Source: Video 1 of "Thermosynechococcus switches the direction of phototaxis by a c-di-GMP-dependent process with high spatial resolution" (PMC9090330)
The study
The authors film living cells of the thermophilic cyanobacterium Thermosynechococcus vulcanus on glass, shine light of different colours on them from the side, and test how light colour, photoreceptors, the second messenger c-di-GMP and type IV pili affect their movement.

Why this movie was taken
It belongs to the tests of single light colours. Wild-type cells lie on a glass surface at 45°C, their normal growth temperature. They are seen as dark rods in transmitted near-infrared light (about 850 nm, 10x objective), which the authors report does not affect motility; there is no fluorescent marker. Green LED light (peak 530 nm; 70 µmol per square metre per second in these tests) comes from the right side of the movie and is switched on at time 0; the label "Green ON" marks it. Single panel, 750 × 563 µm. The printed clock (min:s) runs from -01:00 to 01:29, about 1 s per frame; no scale bar.

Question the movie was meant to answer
Does green light from one side change how the cells move or are arranged, and if so, how soon and in which direction?

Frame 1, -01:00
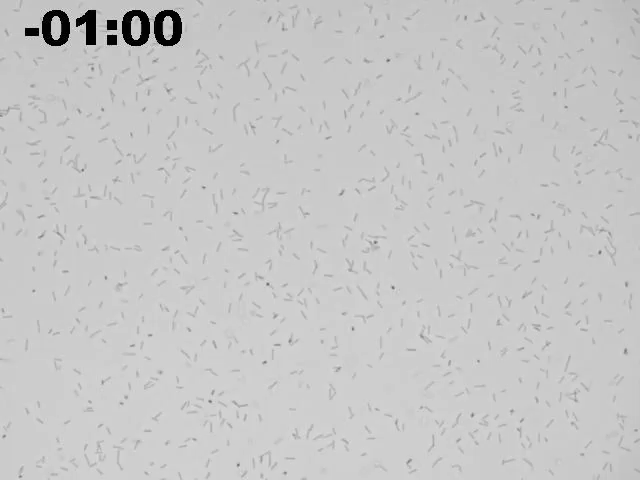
Each rod here is a single Thermosynechococcus vulcanus cell, a photosynthetic bacterium that crawls over surfaces without flagella. In cyanobacteria, such twitching is driven by type IV pili: motor ATPases extend the filaments, their tips grip the surface, and retraction drags the cell along. To move relative to a light source, a cell must sense where the light comes from and bias which pili work, for instance those at one pole or on one side. Earlier work on this species showed that cyanobacteriochrome photoreceptors, which respond to blue and green light, adjust c-di-GMP, a messenger that at high levels favours aggregation over movement. The experiment asks whether lateral green light alone gives these cells a direction.

One minute before that light, the population has no evident order. Mostly single cells, roughly 10 µm long, lie flat across the glass with their long axes pointing every way, as expected without a directional cue. Some touch in V-shaped pairs, perhaps recently divided sisters, or in small tangles, but there are no large aggregates. The few compact dark spots may be cells standing on end, seen down their length, or debris. A single frame cannot show whether the cells are already crawling; the next minute of near-infrared-only imaging provides that baseline.

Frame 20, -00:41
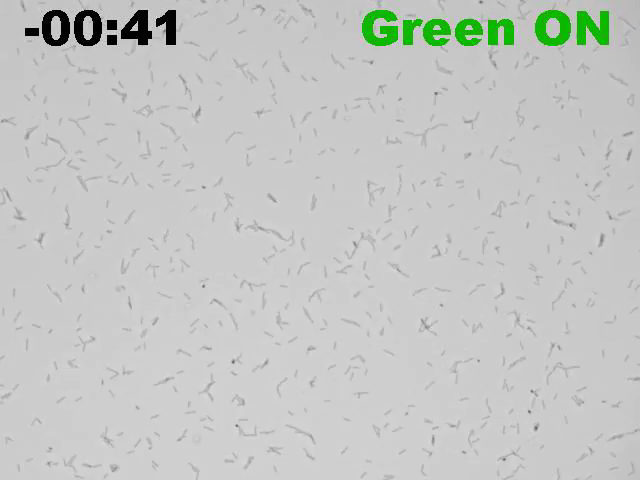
The cells were already motile before any directional cue. From -01:00 to -00:46 the rods turn, shift and make or break contacts with no shared axis. Isolated cells step about 3 µm per frame but average no net displacement along the light axis (-0.1 ± 0.1 µm), so pili are probably firing without a consistent bias. In the authors' movie of a mutant without the pilus motor PilB, comparable cells shift less than 1 µm per frame.

"Green ON" appears at -00:45, on the sixteenth frame. Companion movies of the same length also show their label on the sixteenth frame, where their clocks read 00:00 at 4 s per frame. The printed clock here therefore probably advances 1 s for every 4 s elapsed, and the label marks time zero after a full minute of baseline.

The cells respond almost at once. One to four frames after the label, separate single cells fall from about 600 to 350, chains and tangles grow from about 7% to 25% of the cell area, and most cells standing on end tip flat. Cells probably grip one another more often through pili. A rise in c-di-GMP is an unlikely cause, because in this species blue light drives its synthesis and green light its breakdown (PMC5871770). Movement toward the lamp has not yet appeared.

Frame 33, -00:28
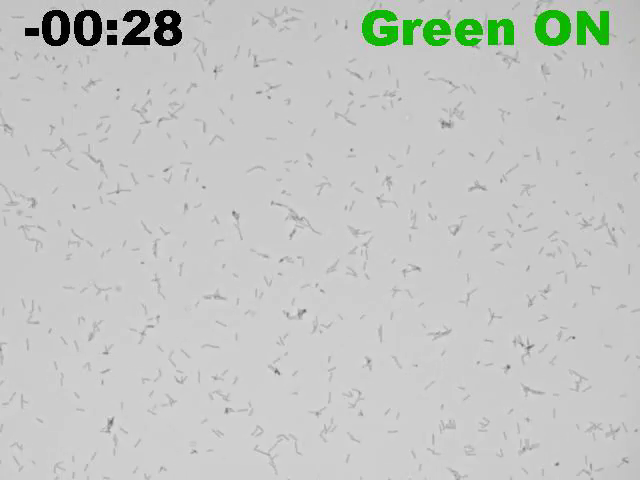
A population-wide bias toward the lamp switches on in this interval. Lamp-ward and away movements stay balanced until about -00:39, then lamp-ward displacement prevails within two or three frames, six to eight frames after the label (roughly 25–30 s if each frame spans 4 s). From -00:37 the bias shows on both the far and near sides of the field. Fixed specks stay put, so stage drift is not the cause. A branched chain near the centre creeps about 40 µm lamp-ward, while a star-shaped tangle closer to the lamp shifts much less, and another hardly at all. Single cells still point every way and show little net drift yet.

Clumping finishes just before the bias appears: the share of cells in groups climbs to about a third by -00:38 and then holds, although individual knots form, darken where cells overlap or tilt up, and loosen again. So the response has two steps, first more cell–cell contact and only then a direction. The delay probably includes the time needed to sense where the light comes from and shift pilus activity to favour the lamp side.

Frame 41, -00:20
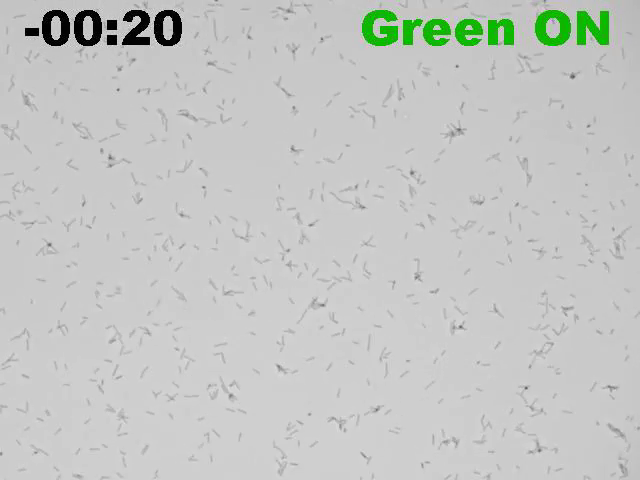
The bias toward the lamp strengthens, which supports positive phototaxis. Tracked clusters now average about 1.2 µm per frame lamp-ward, and most gain ground on both sides of the field. The front of the central branched chain links with cells ahead of it, then parts from its rear body, which advances only about 15–20 µm. Much of the chain's apparent leap is therefore a change of members. A tangle below and lamp-ward of it moves steadily about 20–25 µm, and another group nearby lags and then shifts a similar distance. Three star-shaped groups move about 10 µm or less toward the lamp, while one moves only sideways. Fixed specks stay put, and these unequal paths argue against liquid drift.

Each group probably advances on the net pull of its members' pili, with opposing pulls in compact stars partly cancelling. Single cells still point every way, but that need not mean undirected movement if pili can also pull a cell sideways.

At the probable 4 s per frame, clusters average about 0.3 µm per second and the fastest about 1 µm per second. That suits pilus-driven twitching, which reaches 1.0–1.6 µm per second in Neisseria (PMC4449605).

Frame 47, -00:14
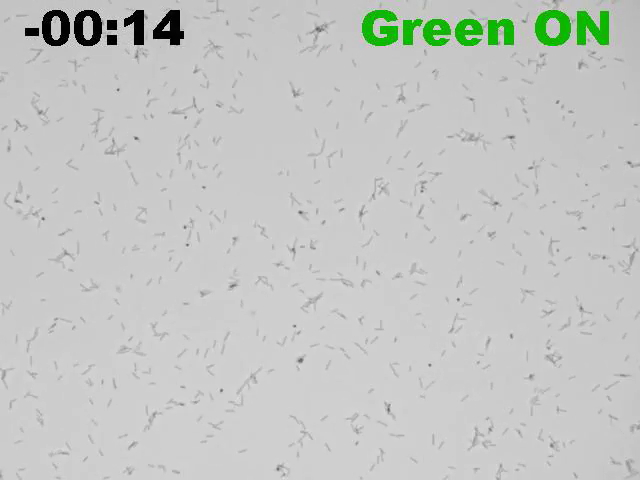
The lamp-ward bias persists but is uneven between groups: about three-quarters of tracked clusters gain ground, by a median of some 9 µm. The star-shaped tangle nearest the lamp, which barely moved early on, now creeps about 17–20 µm that way, and a group below it covers a similar distance. A third, looser group advances perhaps 10–15 µm while fixed specks stay put. The tangle below the centre of the field makes no net progress, and one lamp-ward of it simply loosens into separate cells.

The leading part of the central chain stretches across the light axis and then splits: its upper part draws ahead toward the lamp, while its lower part lags. Pili on different members probably pulled unevenly until the weakest contact gave way, so cell-to-cell contacts appear weaker than the combined pull.

Single cells still show no common orientation. With most clusters gaining ground in all parts of the field, positive phototaxis is the best reading for the population.

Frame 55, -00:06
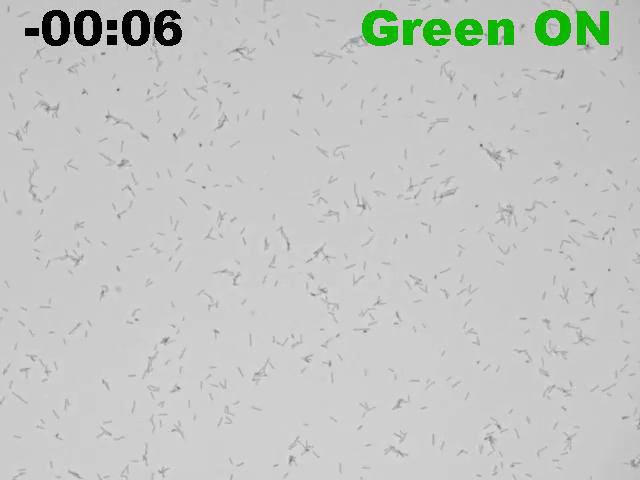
Groups keep making net progress toward the lamp at about the same average pace, and lone cells now clearly share the bias. A compact bundle on the lamp side advances about 25–30 µm while also moving sideways, most of it in the second half of the interval, then fans out. The looser group beside the central chain gains roughly 25 µm. The star nearest it hesitates, then moves about 15 µm as its outline spreads, probably by gaining neighbours. A tangle far from the lamp also creeps about 10 µm, so the bias is not confined to the lamp side. A fixed speck stays put.

The central chain breaks up further: cells on its lamp-ward side advance, while a hooked remnant swings around without gaining ground. That remnant probably has opposed pulls or stronger anchoring. The bundle's stop-start progress fits pilus retractions that are biased but only loosely coordinated between cells.

Since -00:28, isolated single cells have drifted 0.7 ± 0.1 µm per frame toward the lamp without sharing an orientation. Those lying across the light axis drift too, by about 1.1 ± 0.2 µm, so steering does not require pointing at the light. In other work this species has been seen moving perpendicular to its long axis, by pulling with pili from both poles (PMC12288463).

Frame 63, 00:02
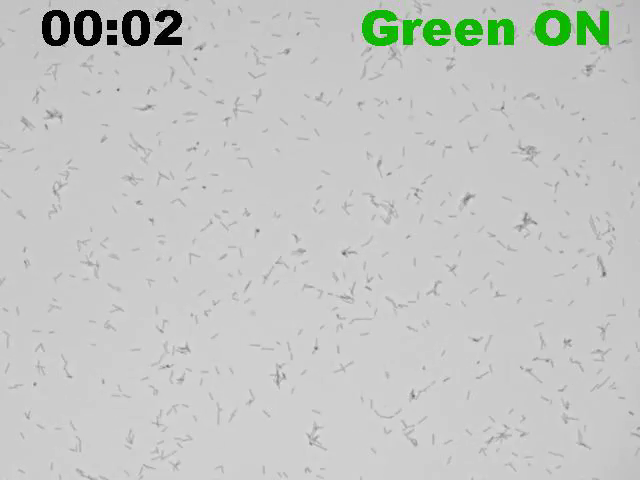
The groups keep advancing toward the lamp, and nothing changes as the clock passes zero. The bundle that had fanned out gathers into a dense tangle and moves steadily about 35 µm lamp-ward. The star below it stalls at first, then gains roughly 23 µm, contracting into a darker knot and drifting sideways. The looser group beside it also compacts and advances about 25 µm in fits and starts. A branched group far from the lamp probably gains around 20 µm, while another there barely moves; fixed specks hold their place.

This smooth crossing fits the reading that the label, not the clock's zero, marks the switch-on. The bias does not predate the light, because the cells showed no net drift before the label. At the probable 4 s per frame, the fastest of these groups moves about 1 µm per second, an ordinary speed for pilus retraction.

Compaction does not stop movement: clustered cells probably share a lamp-ward bias in pilus activity, so their pulls add up. Single cells still lie at all angles.

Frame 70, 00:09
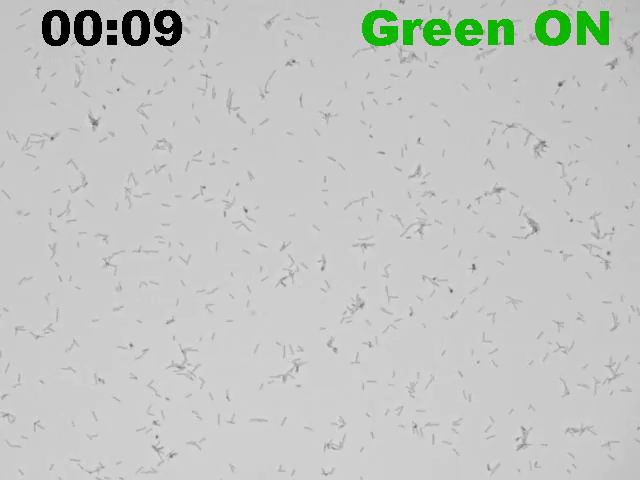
The whole field favours the lamp, and distance from the lamp hardly sets the pace: the third of the field farthest from the lamp drifts nearly as fast as the nearest third. The fastest group I can follow is far from it: a compact cluster advances steadily, about 50 µm. Nearer the lamp, the small tangle between two larger ones and the looser group beside the central chain each gain about 35 µm, while fixed specks stay put. Steep light attenuation across the field would have favoured the near cells, so each cell probably reads light direction locally rather than comparing brightness along the path.

The two large tangles near the lamp are slower. One gains about 15 µm as a curved chain joins its far side; the other stalls, slips back slightly, then recovers to a net gain of under 10 µm, trailing a tail of cells. Contacts with lagging neighbours probably add drag or opposing pulls.

Single cells keep no shared orientation. The fastest cluster's 7 µm per frame is probably about 1.7 µm per second at 4 s per frame, near the top of the usual range for pilus-driven movement.

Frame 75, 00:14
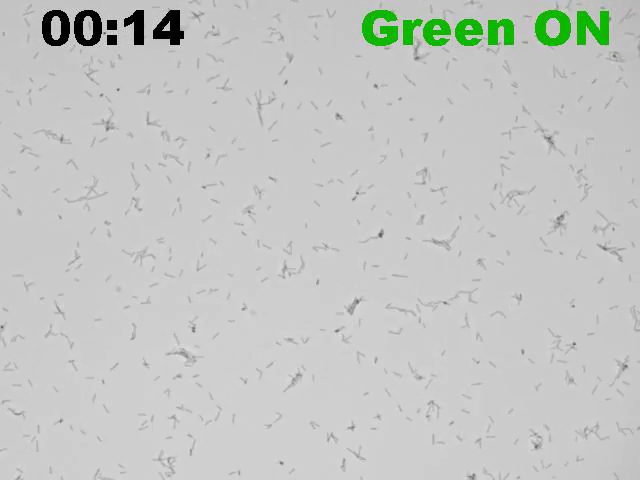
Lamp-ward progress continues but is uneven between groups. Of the two large tangles near the lamp, the lower one, which had stalled, now advances steadily, about 30–35 µm. The upper one gains only around 10 µm, and the small tangle between them moves 15–20 µm while loosening into a spray of cells. The looser group beside the central chain gains roughly 25 µm and stretches into a bundle along the light axis before forking. Farther from the lamp, one tangle creeps about 15 µm, but another makes no lamp-ward gain. Fixed specks hold still.

A cluster below the field's centre contracts into a dense knot without advancing, so its members are probably pulling mainly on one another or against firm anchors. Lamp-ward of it, separate cells and fragments link into a loose chain about 100 µm long, roughly along the light axis. This could be chance contact between crawling cells, since single cells elsewhere remain unaligned.

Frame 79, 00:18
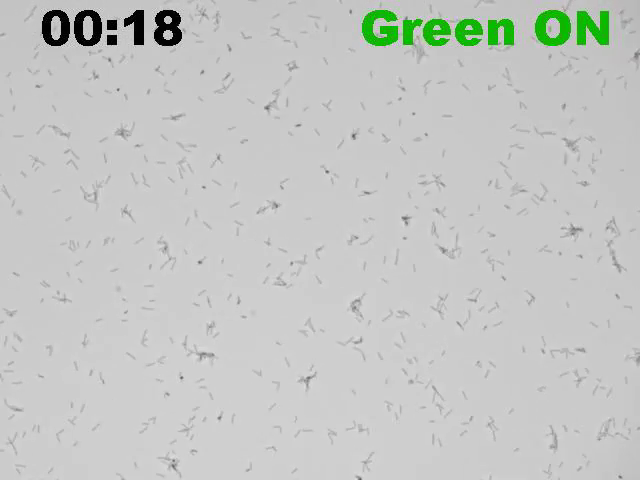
Groups keep advancing toward the lamp while cells continually swap partners, so lamp-ward drift does not depend on lasting attachments. The 100-µm chain breaks from one frame to the next and then scatters into separate cells and small clumps. That supports chance contact and shows how weakly these cells hold one another. Nearer the lamp, two neighbouring groups link into a chain about 60 µm long, nearly at right angles to the light, so neither arrangement suggests alignment with it.

A large tangle on the lamp side gains about 25 µm and the star below it about 15 µm, both more or less steadily. A small dark cluster near the centre moves nearly 30 µm, and several groups far from the lamp gain 15–20 µm. Another far group gains nothing, and the dense knot below centre barely moves, still consistent with opposed pulls or firm anchoring. Fixed specks stay put.

Probably each cell keeps its own pilus bias through regrouping, while contacts mainly set how effectively those pulls add up.

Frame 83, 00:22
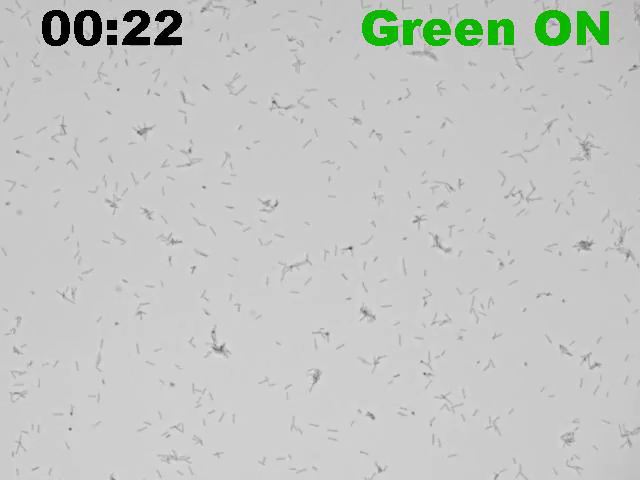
The lamp-ward movement continues, and a group's net pull can change within seconds. The dense knot below centre, nearly stationary before, gains about 12 µm, mostly in the second half of the interval while staying compact. Firm anchoring or opposed pulls could explain its stall only if they were temporary; its members' retractions probably fell briefly into balance.

Other groups keep pace: a star far from the lamp advances fairly steadily, about 25 µm, and both large tangles near the lamp gain around 15 µm, the lower one also shifting sideways as it packs tighter. The small dark cluster near the centre opens into a star of flat-lying cells, yet still moves roughly 15 µm. Compactness therefore does not predict advance. Two groups near the middle, one an elongated tangle, reshape without gaining ground, while fixed specks stay put.

A short chain on the lamp side breaks up as loose cells elsewhere gather into a new branched group. Single cells still lie at all angles.

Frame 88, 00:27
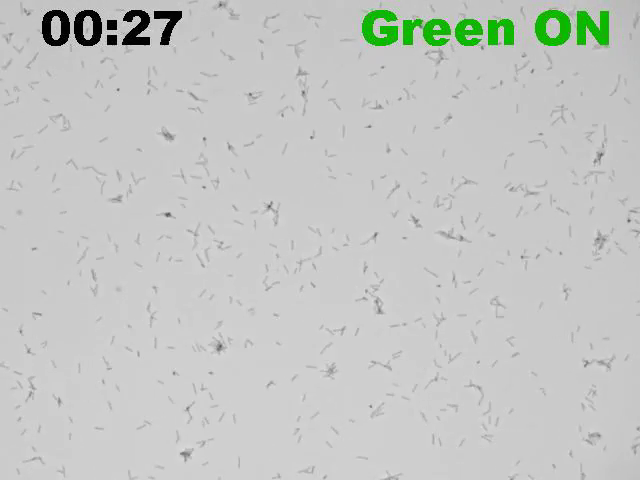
Groups still head for the lamp at unequal speeds, which now brings some of them together. On the lamp side, a compact group gains about 24 µm, catches a looser tangle that gains 15–20 µm, and joins it in a chain roughly along the light axis. So a lamp-ward bias can itself produce aggregation when followers outpace leaders, without any change in cell stickiness.

A tangle nearer the lamp advances about 30 µm, and a star far from it almost as much. The lower large tangle stalls briefly, then gains about 16 µm. The elongated tangle, static before, now flexes and gains a similar distance, so its balance of pulls was also temporary. A radial star below centre gains about 17 µm, mostly early in the interval, and the cluster above it only about 12 µm. A dense star farther from the lamp makes no net progress while fixed specks hold still, probably because its members' pili oppose one another or are anchored. Single cells remain unaligned.

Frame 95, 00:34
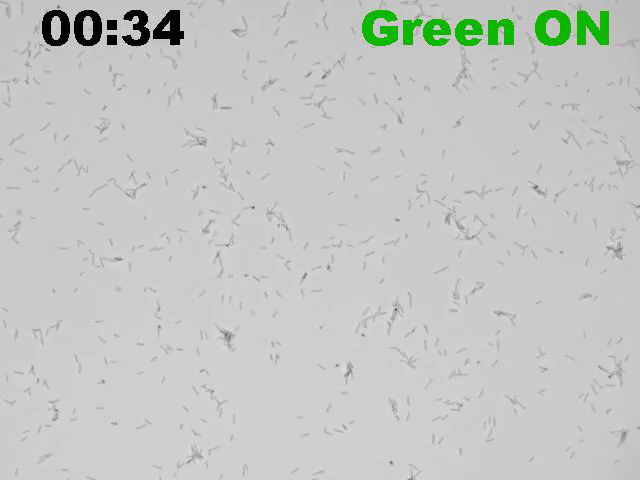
Groups keep heading for the lamp, and followers again catch slower groups. Lamp-ward of centre, a small cluster gains roughly 40 µm and reaches the elongated tangle, which moves only about 15 µm; together they form a curved chain. This second probable catch-up supports unequal speeds as one source of aggregation.

A small dark cluster far from the lamp covers about 45 µm even as it tightens and opens, and another there advances fairly steadily, about 33 µm. The large tangle nearest the lamp gains about 17 µm. The radial star below centre moves about 30 µm while compacting, then slips back around 10 µm. Its pili probably fell further out of balance in the lamp's favour, then lost grip or were outpulled.

The body of the cluster above it advances about 20 µm, and a small group coming up from behind links to its rear as a trailing arm. This is another follower closing on a slower group, so the chain it makes owes more to joining than to stretching. Fixed specks hold still, and single cells remain unaligned.

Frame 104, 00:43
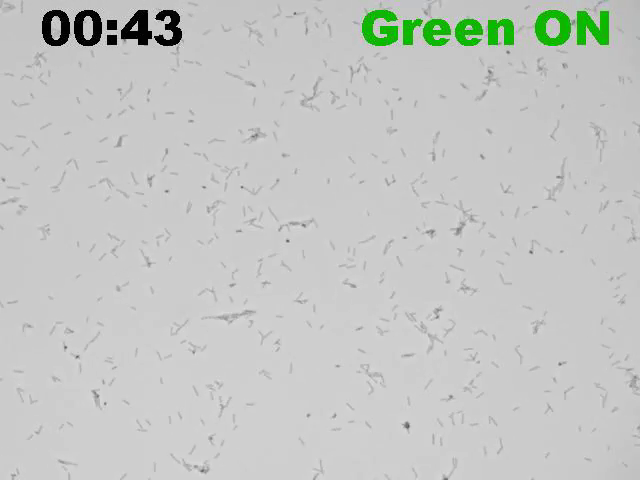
Lamp-ward movement continues, with two groups now stretching along the light axis. The fastest group I can follow is a tangle on the far side, which advances almost without pause, roughly 65–70 µm, while rearranging its cells throughout.

The dense tangle below centre instead opens, drifts sideways about 25 µm, then draws out into a narrow bundle some 60 µm long pointing at the lamp. Its leading tip reaches a speck that had stayed fixed, while its middle gains little. The central cluster also straightens into a lamp-ward chain and moves about 20–25 µm. Leading cells are probably pulling ahead while contacts or anchors hold the rear. Single cells remain unaligned, so this looks like tension within groups rather than steering by orientation.

The group lamp-ward of that tangle gains about 40 µm, mostly mid-interval, then pauses. The curved chain formed by the earlier catch-up packs together without net gain. On the far side, cells briefly join in an open loop that soon breaks, again showing weak contacts.

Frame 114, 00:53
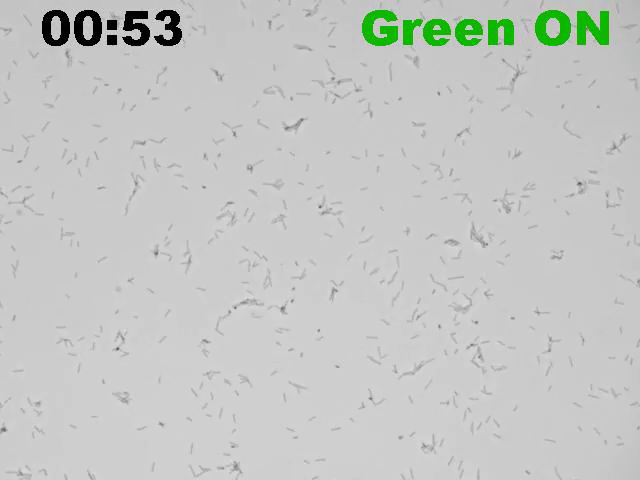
The two groups that had stretched toward the lamp now diverge, which supports passing tension within groups rather than lasting alignment. The central chain swings oblique to the light, gathers into a compact cluster while its middle barely advances, then opens into a star and gains ground, about 30 µm overall. Its rear contacts probably released, letting trailing cells catch up. The bundle below centre instead lengthens into an arched chain about 90 µm long, its front advancing roughly 40 µm and its rear half that or less. Some contacts can therefore outlast ten frames of uneven pulling, probably about 40 s.

Elsewhere lamp-ward movement continues. A compact group above centre advances fairly steadily, about 45 µm, as does a tangle lamp-ward of the bundle, which flattens along the light axis. The tangle right of centre gains only 15–20 µm, and a small neighbour stalls before moving about 25 µm. Fixed specks stay put and single cells lie at all angles, so the directional bias persists without common orientation.

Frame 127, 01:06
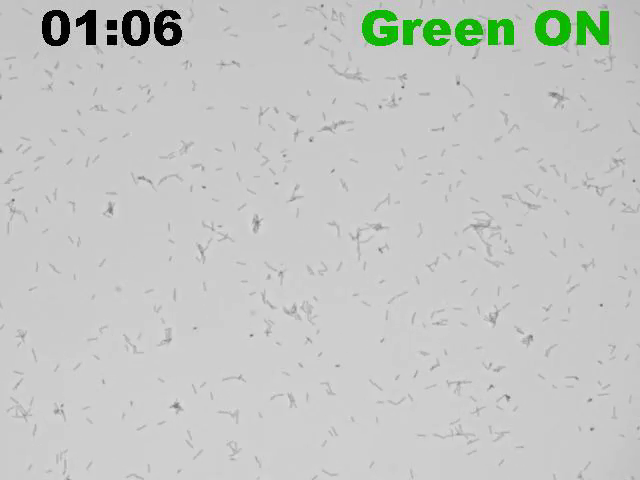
The chains' contacts are giving way again while the lamp-ward bias persists. The arched chain below centre first bunches into a bundle, then breaks into neighbouring clumps and loose cells, its middle still advancing roughly 40–45 µm. Its contacts thus lasted longer than most but stayed reversible. The central group stretches along the light axis, compacts, then opens into a branched form, gaining about 55 µm throughout. Such alignment is transient, probably produced by uneven pulling.

The tangle right of centre behaves differently: it lengthens and branches but nets less than 10 µm, as a small trailing group appears to reach it. Its members' pili probably oppose one another or grip firm anchors. A star nearer the lamp creeps about 10 µm in the first half, then gathers and gains nearly 40 µm, so such stalls can end abruptly.

The compact group above centre adds about 45 µm, and far-side clusters advance too, while fixed specks stay put. Single cells remain unaligned, and nothing suggests the response is adapting.

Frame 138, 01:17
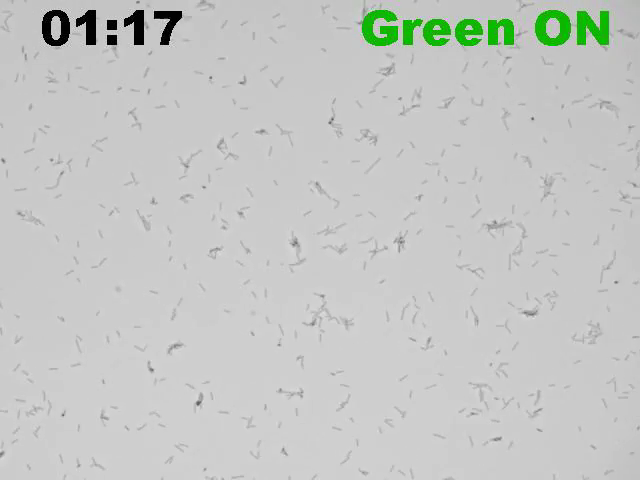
The cells still crawl toward the lamp, and the central group shows how uneven pulling sorts them. It stretches along the light axis, then splits. A leading bundle pulls ahead and ends as a star about 25 µm nearer the lamp, while the rear bends into a hook, lags and falls apart into small clumps. Just below, clumps left by the arched chain link again into a chain, then open into a branched cluster, advancing roughly 30 µm, so broken contacts readily re-form.

The compact group above centre stretches across the light axis but contracts before breaking, gaining about 45 µm overall. Its contacts probably withstood the tension.

The tangle right of centre moves only about 15–20 µm and keeps a long bent arm on its lamp-ward side. A star nearer the lamp gains about 40 µm, fastest at the end, and the knot beyond it probably about 70 µm while loosening. Far-side groups gain anywhere from 10 to 40 µm, a few more. Fixed specks hold still and single cells remain unaligned, so the bias persists without evident adaptation.

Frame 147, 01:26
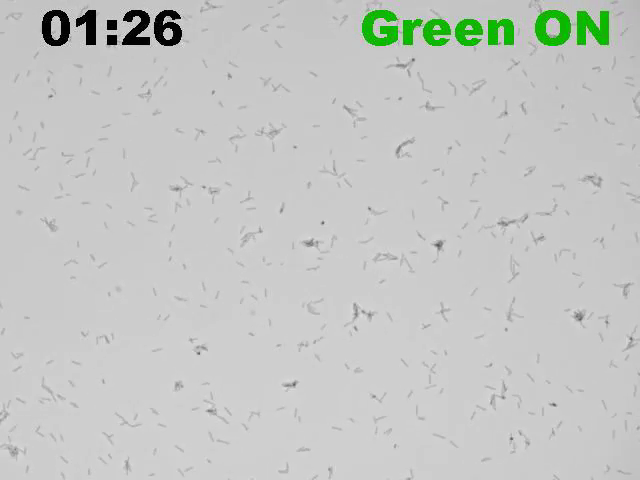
The cells keep crawling toward the lamp, and the tangle right of centre shows a slow group whose front cells still pull. Its body gains only about 10 µm, while a hooked chain on its lamp-ward side sheds its bent arm and swings along the light axis, its tip reaching about 35 µm farther. This favours anchoring or drag at the rear over loss of lamp-ward bias, though cells joining the tip could add to its reach.

A star above and lamp-ward of it advances steadily, about 50 µm, even while drawn out across the light axis. So a group, like a single cell, need not point at the lamp to approach it. A knot nearer the lamp gains about 55 µm, mostly after an initial pause, and packs tighter. The star behind the tangle moves about 45 µm in two bursts separated by a stall.

The central hooked group hardly advances until it compacts near the end, gaining about 15 µm overall. Far-side groups gain 25–30 µm, fixed specks hold still, and the bias shows no evident decay.

